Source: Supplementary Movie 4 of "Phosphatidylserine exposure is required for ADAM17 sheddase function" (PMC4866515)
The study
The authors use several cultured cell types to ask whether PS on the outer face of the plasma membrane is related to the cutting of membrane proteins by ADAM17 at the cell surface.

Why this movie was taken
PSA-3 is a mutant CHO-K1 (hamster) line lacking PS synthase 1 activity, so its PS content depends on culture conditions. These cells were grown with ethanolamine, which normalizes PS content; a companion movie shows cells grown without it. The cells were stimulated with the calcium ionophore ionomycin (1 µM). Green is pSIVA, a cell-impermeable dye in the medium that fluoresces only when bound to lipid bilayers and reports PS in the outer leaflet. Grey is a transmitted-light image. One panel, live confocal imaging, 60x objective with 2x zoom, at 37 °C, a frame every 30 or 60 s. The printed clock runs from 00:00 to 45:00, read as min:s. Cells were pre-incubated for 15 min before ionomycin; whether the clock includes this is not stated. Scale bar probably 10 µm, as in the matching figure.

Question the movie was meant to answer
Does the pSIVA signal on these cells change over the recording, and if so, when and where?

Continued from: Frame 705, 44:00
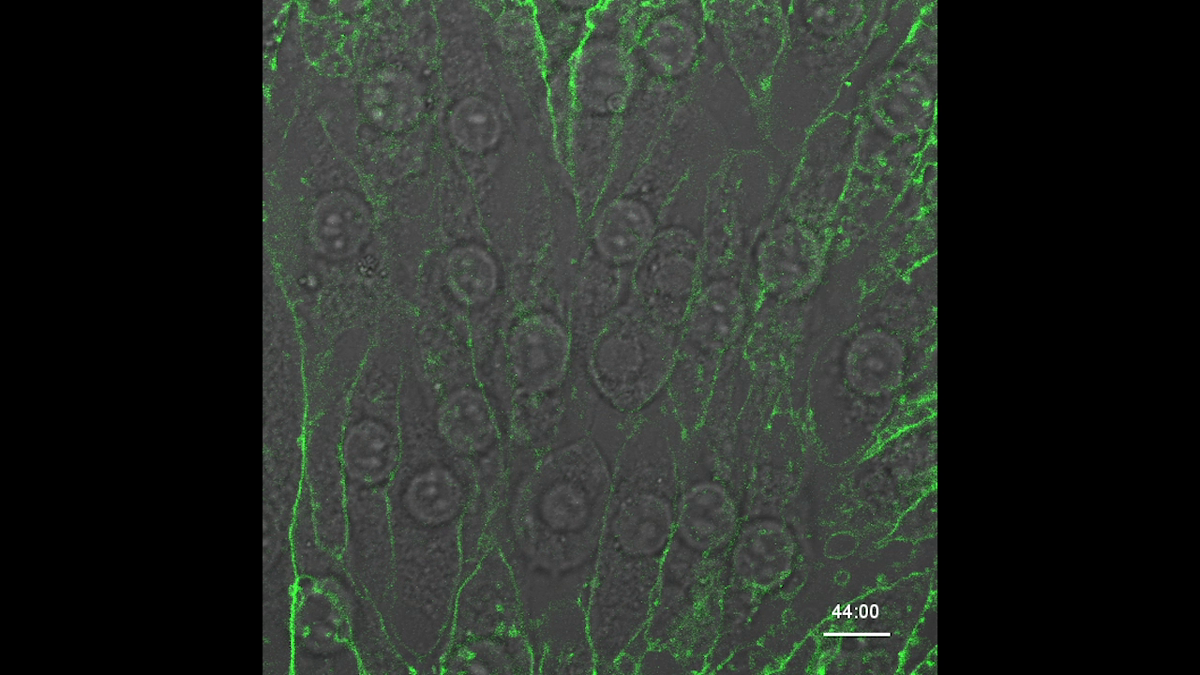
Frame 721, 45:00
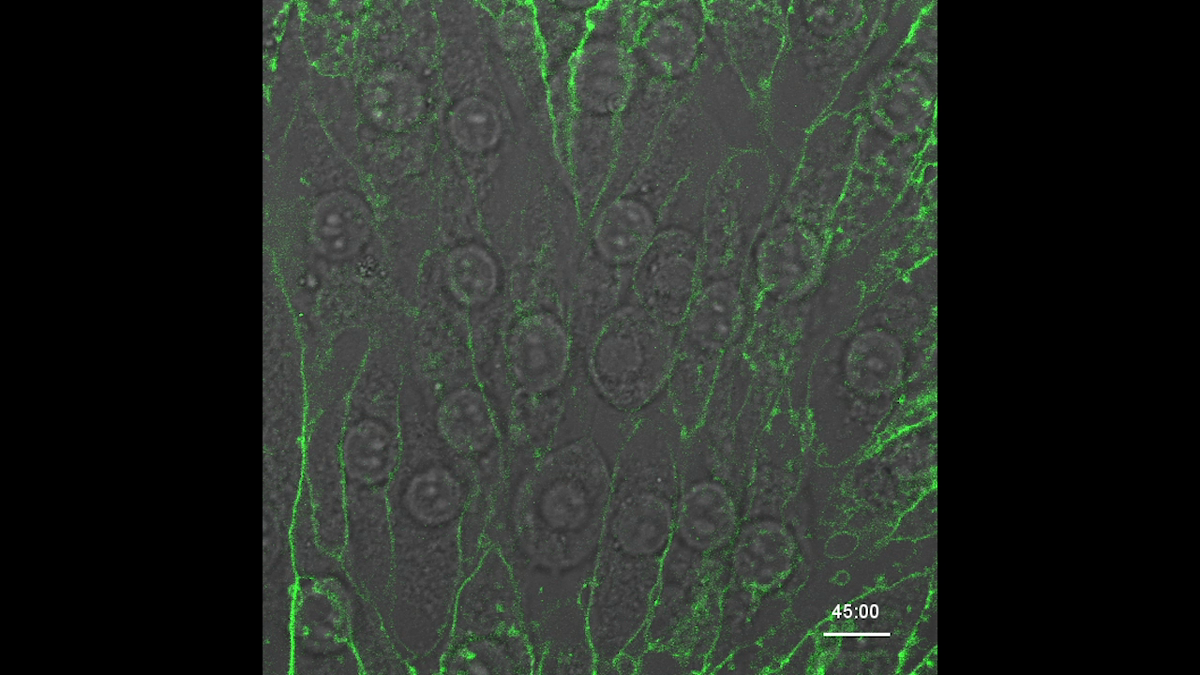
The PSA-3 cells end the recording still exposing PS, about 30 minutes after onset, and this last minute brings only local change. The central oval cell may round a little further: its lower end, still pointed at 44:30, is slightly blunter by 45:00. Cortical tension pulling it off weakened adhesions remains probable, but one frame cannot settle that. pSIVA over the late-responding right-edge cell is still creeping up. A small pSIVA-lined loop on the margin of a cell below holds its place, as it has for minutes, so it is a stable fold, gap or vesicle rather than a new bleb.

pSIVA still follows margins, patches and ringed vesicles without uniformly filling any cell, so sustained exposure remains the best reading. Across the movie, asymmetry held until about 15:00, then failed within minutes, unevenly between cells, and did not recover. That fits calcium-activated scrambling of an ethanolamine-restored PS pool. In the companion movie, PSA-3 cells grown without ethanolamine show far weaker signal for most of the recording and a partial rise only in its last ten minutes, which supports dependence on that pool. ADAM17 activity was not measured here.

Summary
PSA-3 cells, like animal cells generally, keep PS on the cytoplasmic leaflet using flippases. High calcium can inhibit flippases and open scramblases, which carry PS outward. Through 14:30 these flat, spindle-shaped cells held that asymmetry, with only isolated pSIVA specks flickering at fixed spots. At 15:00 pSIVA marked the first short membrane stretches, and by 17:30 it outlined many cells as they thickened, turned granular and drew apart. That timing suggests ionomycin arrived near 15:00, and the speed fits a calcium-activated scramblase, possibly TMEM16F; neither was tested. By 20:00 exposure had spread into patches over cell bodies, and some central cells joined only between 21:00 and 26:00.

Total signal paused from about 22:30 to 27:00, rose by another fifth to 31:00, and then held to 45:00 while individual cells moved in opposite directions. Outer margins of an upper and a lower-left cell strengthened, and central outlines thinned. One cell at the right edge turned granular only at 35:30 and then gained pSIVA. Nuclei looked rounder, and two or three central cells rounded up late, probably through swelling and cortical tension. No cell filled uniformly with dye, so surface exposure explains the signal better than widespread rupture.

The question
Yes, pSIVA signal rises clearly. It is nearly absent until 14:30, starts at 15:00, outlines many cells by 17:30, reaches a first plateau by about 22:30 and a second, about a fifth higher, by 31:00. It is still there at 45:00, without general recovery. It appears first at tips and borders, then also over cell bodies, unevenly between cells.

The movie answers when and where clearly, but why only partly. The time of ionomycin addition is not marked, there is no unstimulated control here, and focus may shift near onset. In the companion movie without ethanolamine, exposure starts at about 16:30 and its field-wide signal stays roughly ten times lower at 20:00 to 26:00. It rises from about 37:00 to around a third of the level here. That supports dependence on PS content, but it is one sparser field, and matching display settings are not stated. ADAM17 activity was not measured.

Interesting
1. Neighbouring cells start exposing PS minutes apart, and the right-edge cell responds about 20 minutes late, turning granular before its pSIVA rises. The spread is clear; its cause is not. Calcium load or scramblase abundance may differ. Imaging a calcium indicator with pSIVA, then staining the same cells for TMEM16F, would separate these.

2. The central cells that round up by 45:00 carry thin outlines that lose about half their signal between 31:00 and 44:00, while the lower-left cell's outer margin doubles. Opposite changes argue against uniform bleaching. Rounding and strong exposure may therefore be separable, or membrane unfolding or shedding may dilute the signal; in Jurkat T cells, ionomycin-driven exposure is followed by vesicle shedding (PMC6345885). I am moderately sure of the mismatch. Z-stacks with a general membrane dye, with and without myosin inhibition, would test it.

3. Near the scale bar, one pSIVA-ringed sphere grows from about 3 µm across at 24:00 to about 4 µm by 38:00, if the bar is 10 µm. A smaller neighbour stays near 2 µm but dims after about 32:00. They could be released vesicles or attached blebs, one swelling osmotically or fusing with others; a focus change could mimic growth and dimming. I am fairly unsure. Z-stacks with a cytosolic marker, and a change in medium osmolarity, would help decide.

